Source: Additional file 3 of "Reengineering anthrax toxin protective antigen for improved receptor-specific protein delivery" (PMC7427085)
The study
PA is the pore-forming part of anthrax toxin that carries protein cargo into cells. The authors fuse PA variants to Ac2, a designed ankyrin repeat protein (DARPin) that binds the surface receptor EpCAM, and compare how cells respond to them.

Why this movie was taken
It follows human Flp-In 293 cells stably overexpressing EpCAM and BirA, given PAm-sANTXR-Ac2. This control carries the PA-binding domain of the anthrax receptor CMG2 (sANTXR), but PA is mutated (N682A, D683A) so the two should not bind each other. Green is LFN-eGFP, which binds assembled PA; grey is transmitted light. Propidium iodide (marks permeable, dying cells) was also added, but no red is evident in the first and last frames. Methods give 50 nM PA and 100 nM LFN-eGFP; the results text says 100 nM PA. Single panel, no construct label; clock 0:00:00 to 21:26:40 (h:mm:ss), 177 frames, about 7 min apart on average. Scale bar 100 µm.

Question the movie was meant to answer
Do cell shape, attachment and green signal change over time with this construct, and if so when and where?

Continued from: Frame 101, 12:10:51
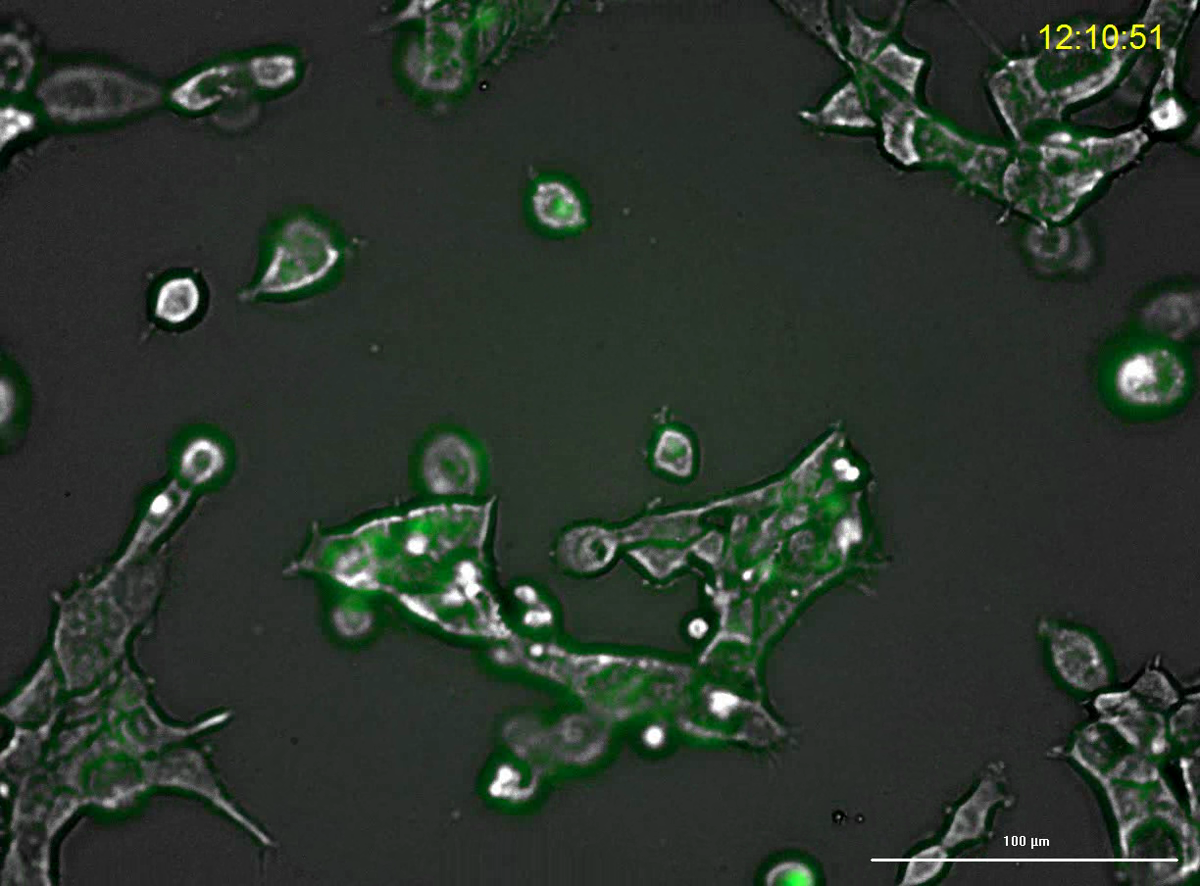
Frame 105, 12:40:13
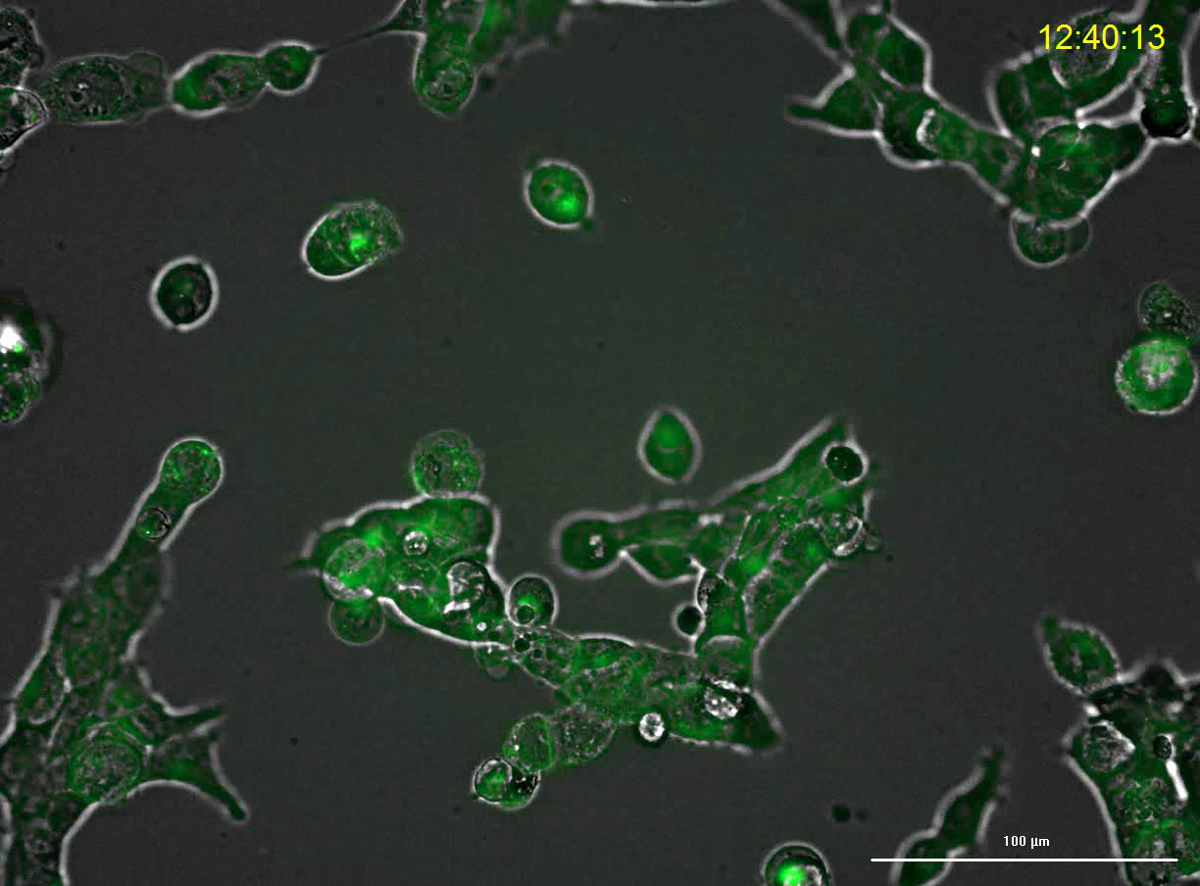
The injured cells keep losing their grip on the substrate while their cortex becomes unstable. The clearest case is the free teardrop at upper left, which is two joined cells: the one that swelled from 8:45 and the dense, tapered partner it sits against. The swollen cell's margin, ragged since about 11:34, carries clear blebs at 12:18 and more at 12:25. Its partner's tail thins to a thread by 12:32, and by 12:40 the two form a compact oval, dense at one end and granular at the other. Blebbing means the membrane is lifting off a weakened or overpressured cortex, and tail loss means the last adhesions gave way; contractility, water influx or both could drive this. At the field's upper-left margin, one cell of another pair also pinches into a distinct sphere. Islands and swollen cells otherwise barely change.

LFN-eGFP halos disappear and return with focus, so they were not surface binding. In the higher focal plane, the blebbing cell retains its compact patch and the balloons contain scattered specks. This suggests LFN-eGFP remains at least partly in vesicles even as cells fail, though a dilute cytosolic pool cannot be excluded. No propidium iodide entry is evident.

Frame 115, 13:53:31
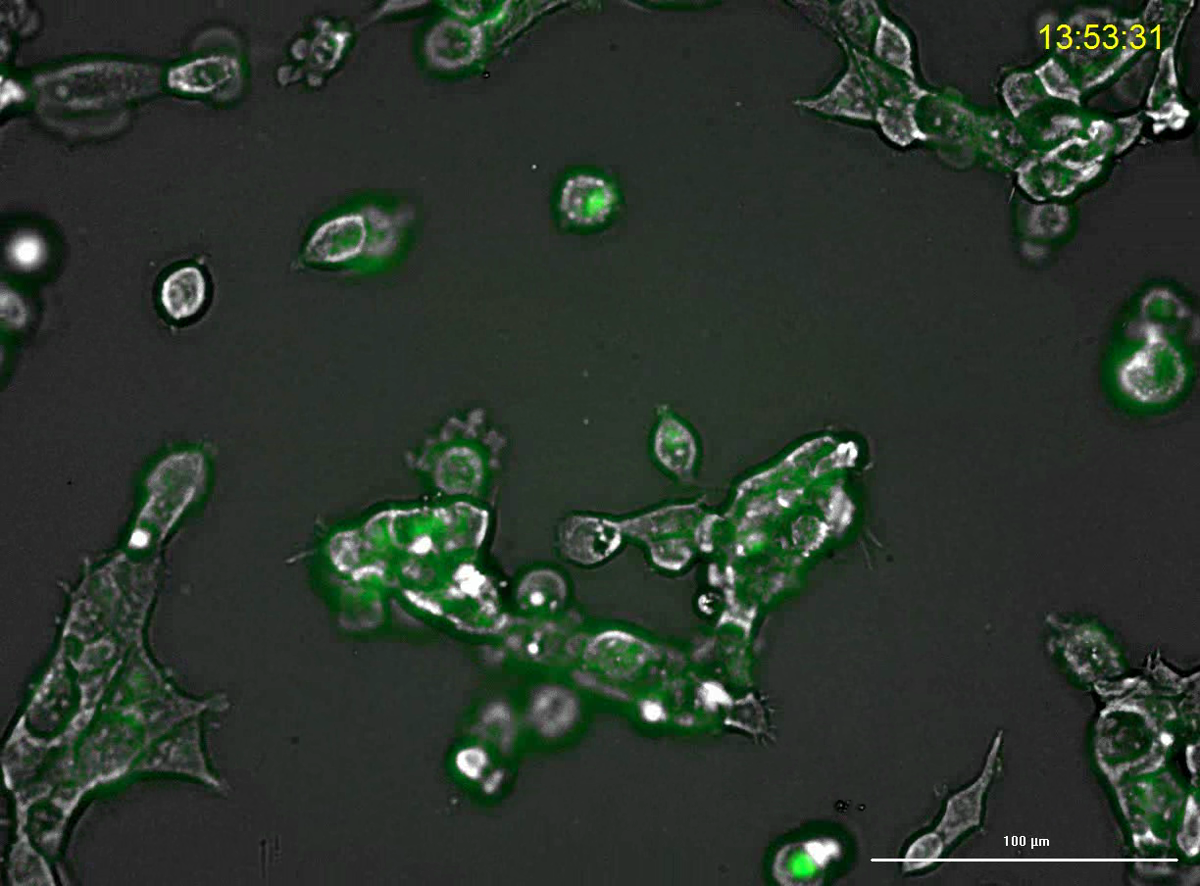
Some swollen cells are now blebbing violently, throwing out large lobes and pulling them back. The balloon on top of the central island pushes out two large clear blebs by 13:02–13:09. They shrink to a small grey cap by 13:16, swell again by 13:24, and by 13:53 the cell wears a crown of small lobes over a still round body. At the upper-left margin, one cell separates by 12:54, stays round on a thin tether and shows knobs at 13:53. Repeated growth and retraction needs a cortex that can still contract, so this is active blebbing, not yet break-up. It occurs in apoptosis, where caspase-activated actomyosin contraction drives blebs, but also in cells under raised internal pressure; neither caspases nor pressure is measured here.

The process remains uneven. The free cell above the central island, which had drawn out short points again at 12:32–12:54, rounds by 13:16, while the lower-left island stays spread. The lower focal plane at 13:53 reveals fine spikes at island margins, probably retraction fibres or filopodia still touching substrate.

LFN-eGFP forms an increasingly compact patch in that rounded cell; the dark rims and outer glow are defocus. No propidium iodide entry is evident.

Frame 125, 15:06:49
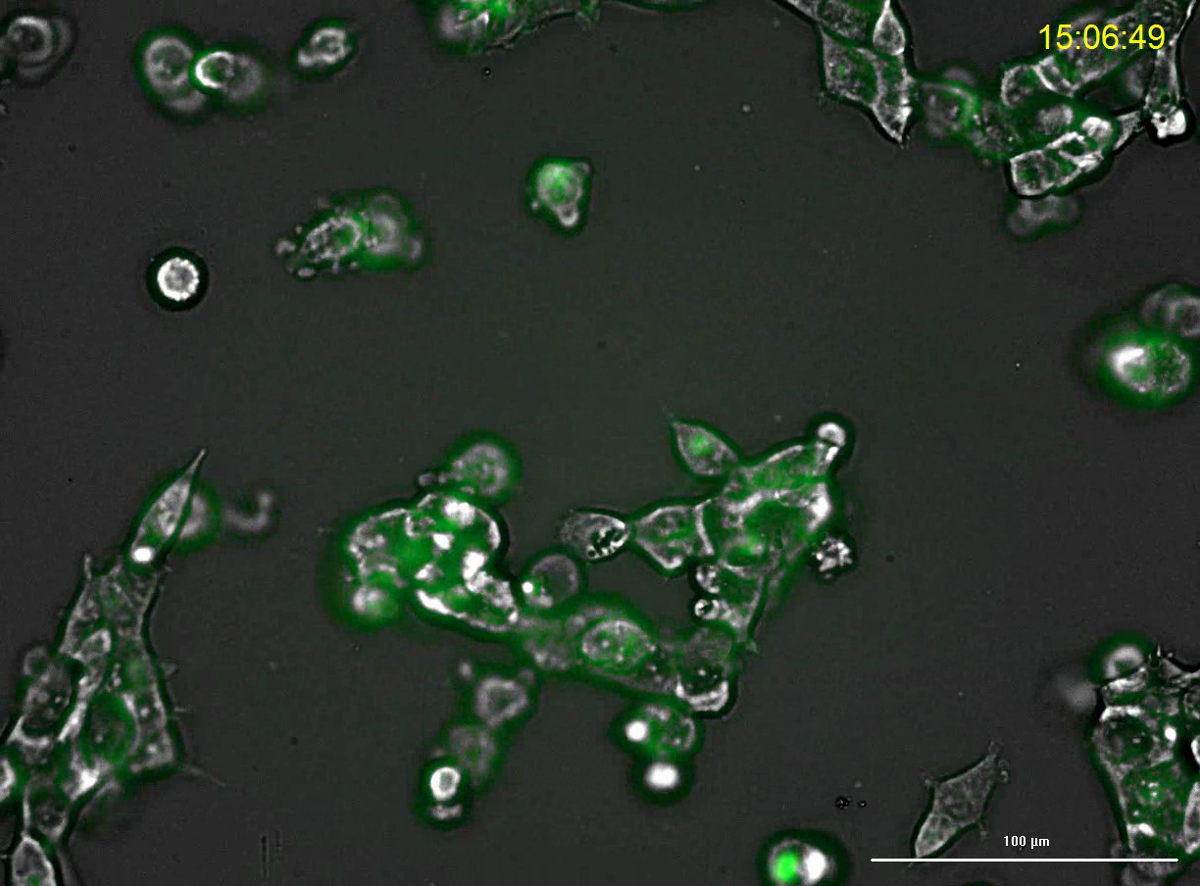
The islands are now losing cells and margins that had stayed attached, including the spread lower-left island. Its broad side arms pull in by 15:06, mostly in the last 15 minutes, leaving a fine thread where adhesions held longest. At its upper end, a pale balloon separates from the remaining spindle and trails a membrane string. On the central island's lower edge, a rounded cell with refractile bodies bulges out by 14:44, and the spiky foot beside it then retracts.

Cortical blebbing remains reversible: the free cell above this island pushes out and withdraws blebs repeatedly, and the swollen cell on the island's top draws in its crown of lobes and is smooth by about 14:44. Both still have an active actomyosin cortex. The lower-right spindle broadens, so injury remains uneven.

LFN-eGFP persists as patches and specks, consistent with vesicular retention. No propidium iodide entry is evident.

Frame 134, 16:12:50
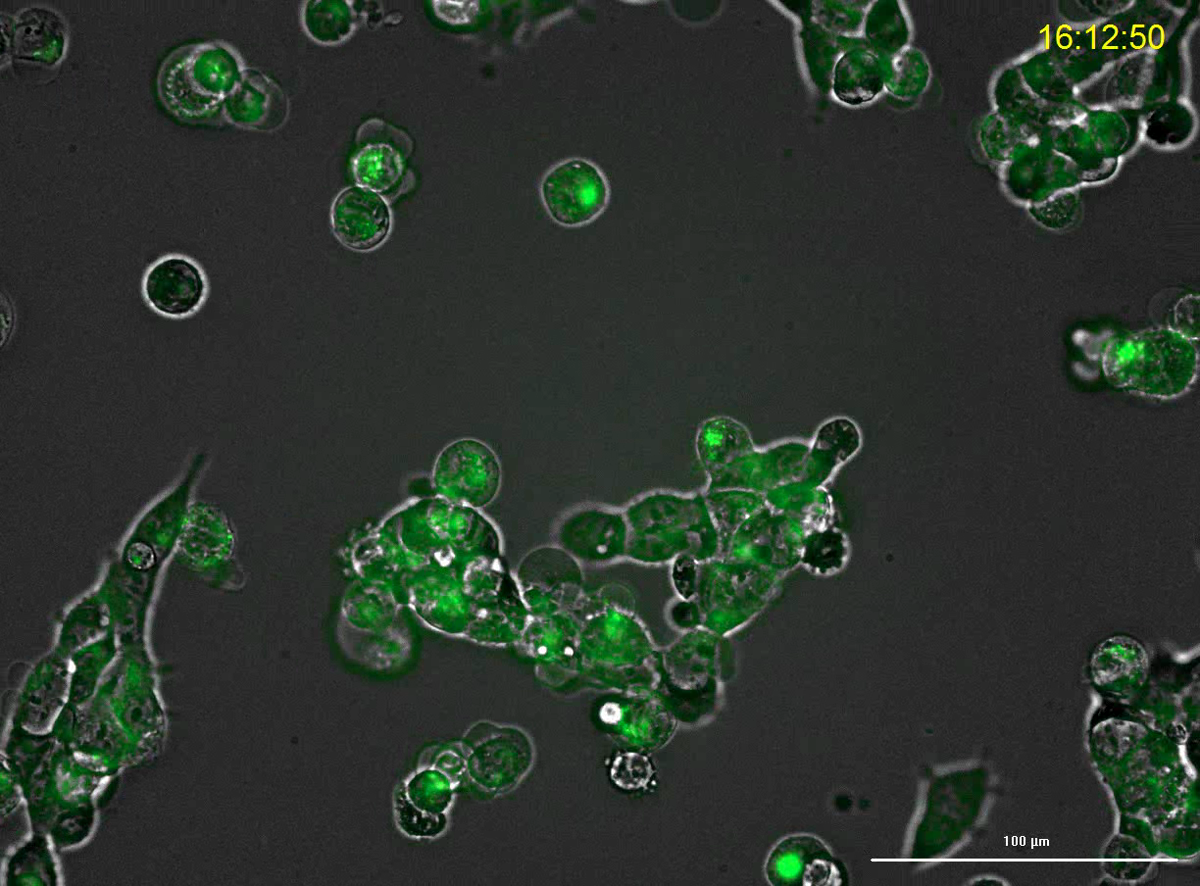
The cells continue to round and bleb, but their plasma membranes still seem to hold. The cell atop the right arm of the central island loses its pointed tip by 15:21 and becomes a ball, keeping its compact LFN-eGFP patch. The fragmented-looking pair left of the free round cell resolves into two joined spheres by 15:21, so that ragged outline was dynamic blebbing rather than break-up. In the upper-right island, a long-spread point contracts into a round cell by 16:05, another late loss of adhesion.

The higher focal plane at 16:12 reveals thin, clear domes over granular bodies in several clusters. Membrane lifted from a weakened cortex by internal pressure would explain them, perhaps aided by water influx. LFN-eGFP patches and specks remain inside the bodies while most domes look empty, favouring vesicular retention. The sudden brightening comes with refocusing, so it does not show new uptake. The lower-right spindle stays spread, and no propidium iodide entry is evident.

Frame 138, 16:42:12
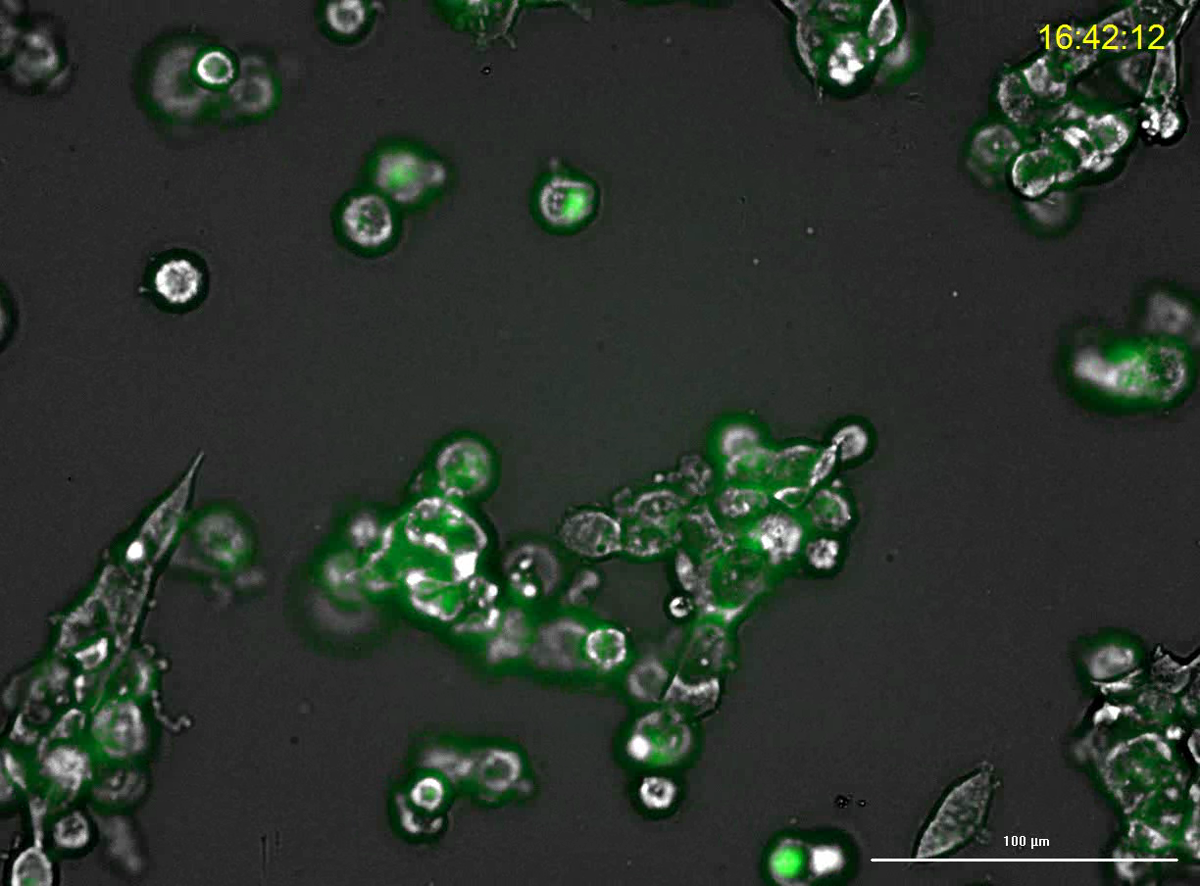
The last spread cells are now contracting and the central island is loosening into a chain of rounded cells. The lower-right spindle, which had held its broad shape until about 16:34, narrows to a slender leaf by 16:42, so even this late holdout is losing adhesion. In the central island, the cells of the bridge round apart from about 16:20, and beaded blebs line the left-pointing arm by 16:42, though the lower focal plane may also reveal blebs already there.

The clear dome above this bridge becomes a near-complete sphere by 16:27, with moving granules and a little LFN-eGFP inside. Organelles are probably being pushed into a space where membrane has lifted from the cortex, so not all domes are empty. The free round cell extends a bleb by 16:20 and has largely withdrawn it by 16:42, implying that its actomyosin still works.

Defocus, not redistribution, explains the LFN-eGFP halos and dimming from 16:34; no propidium iodide entry is evident.

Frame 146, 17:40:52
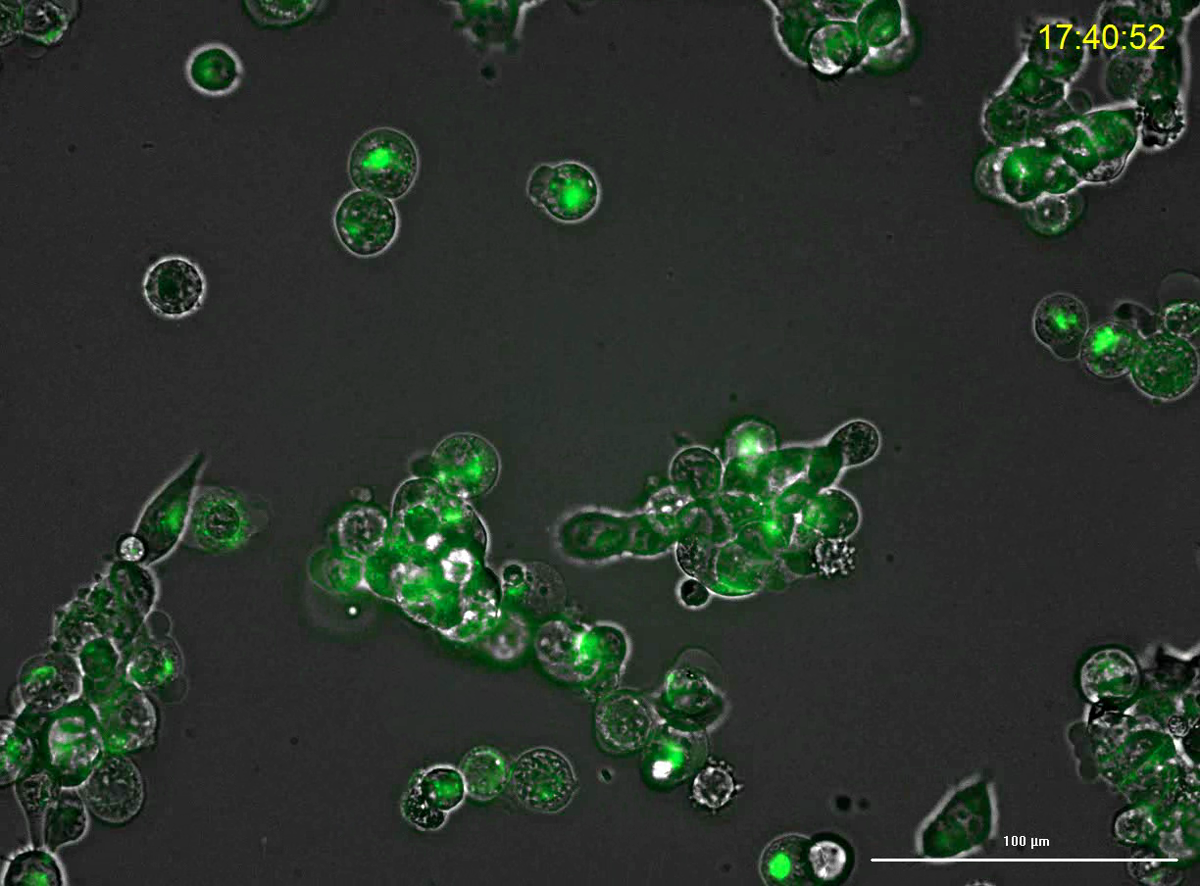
The rounded cells are now losing their contacts with each other, so the central island breaks in two. The cell hanging below its right half is held by a narrowing neck that is still intact at 17:18 and gone by 17:26. That cell then rounds up against the lower cluster beneath clear domes, and the right half closes into a smooth edge. Contracting cells probably pull apart as cadherin contacts weaken, though neither is measured. The mass at the right edge likewise resolves into separate spheres, and most lower-left cells become balls below a detaching spindle. Two swollen cells of the upper-left trio slide away from their small partner by 17:26 and drift out of view by 17:40; they move as intact spheres, so this is lost attachment, not bursting.

The lower-right spindle stays attached but keeps the narrower leaf shape in the higher focal plane too, so its contraction is real and continues slowly. The free round cell keeps extending and withdrawing blebs, so its actomyosin still works. LFN-eGFP persists as patches and specks, consistent with vesicular retention. No propidium iodide entry is evident.

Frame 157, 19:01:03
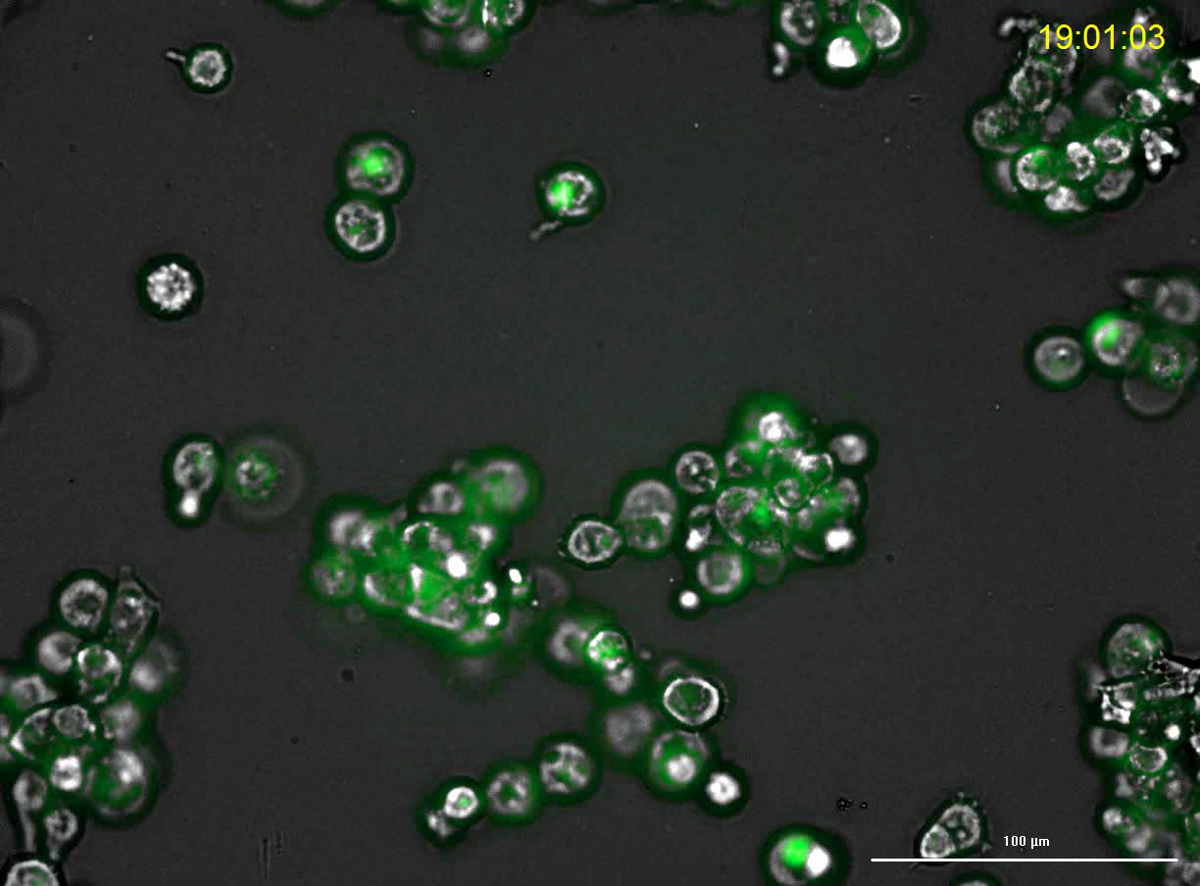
The remaining anchored cells are letting go, and the islands are becoming loose clusters of swollen spheres. The spindle above the lower-left island keeps its long tip until about 18:31, shortens by 18:46 and is a separate oval by 19:01. This loss of shape within about 30 minutes suggests its last adhesions failed under cortical tension. Its balloon-like neighbour now has granules inside a wide, clear membrane, consistent with water influx, though PA pores are not proven to be the cause.

In the right half of the central island, the left-pointing arm first constricts, then one cell swells, leaving two distinct spheres. The lower-right spindle goes on contracting: by 18:10–18:31 its long point is gone and two rounded lobes with a partition between them stand out, so it is probably two joined cells. The free round cell still blebs, ending with a thin tail, so its cortex remains active.

LFN-eGFP patches persist in sharper planes, favouring vesicular retention; the final halos and bright bodies are defocus. No propidium iodide entry is evident.

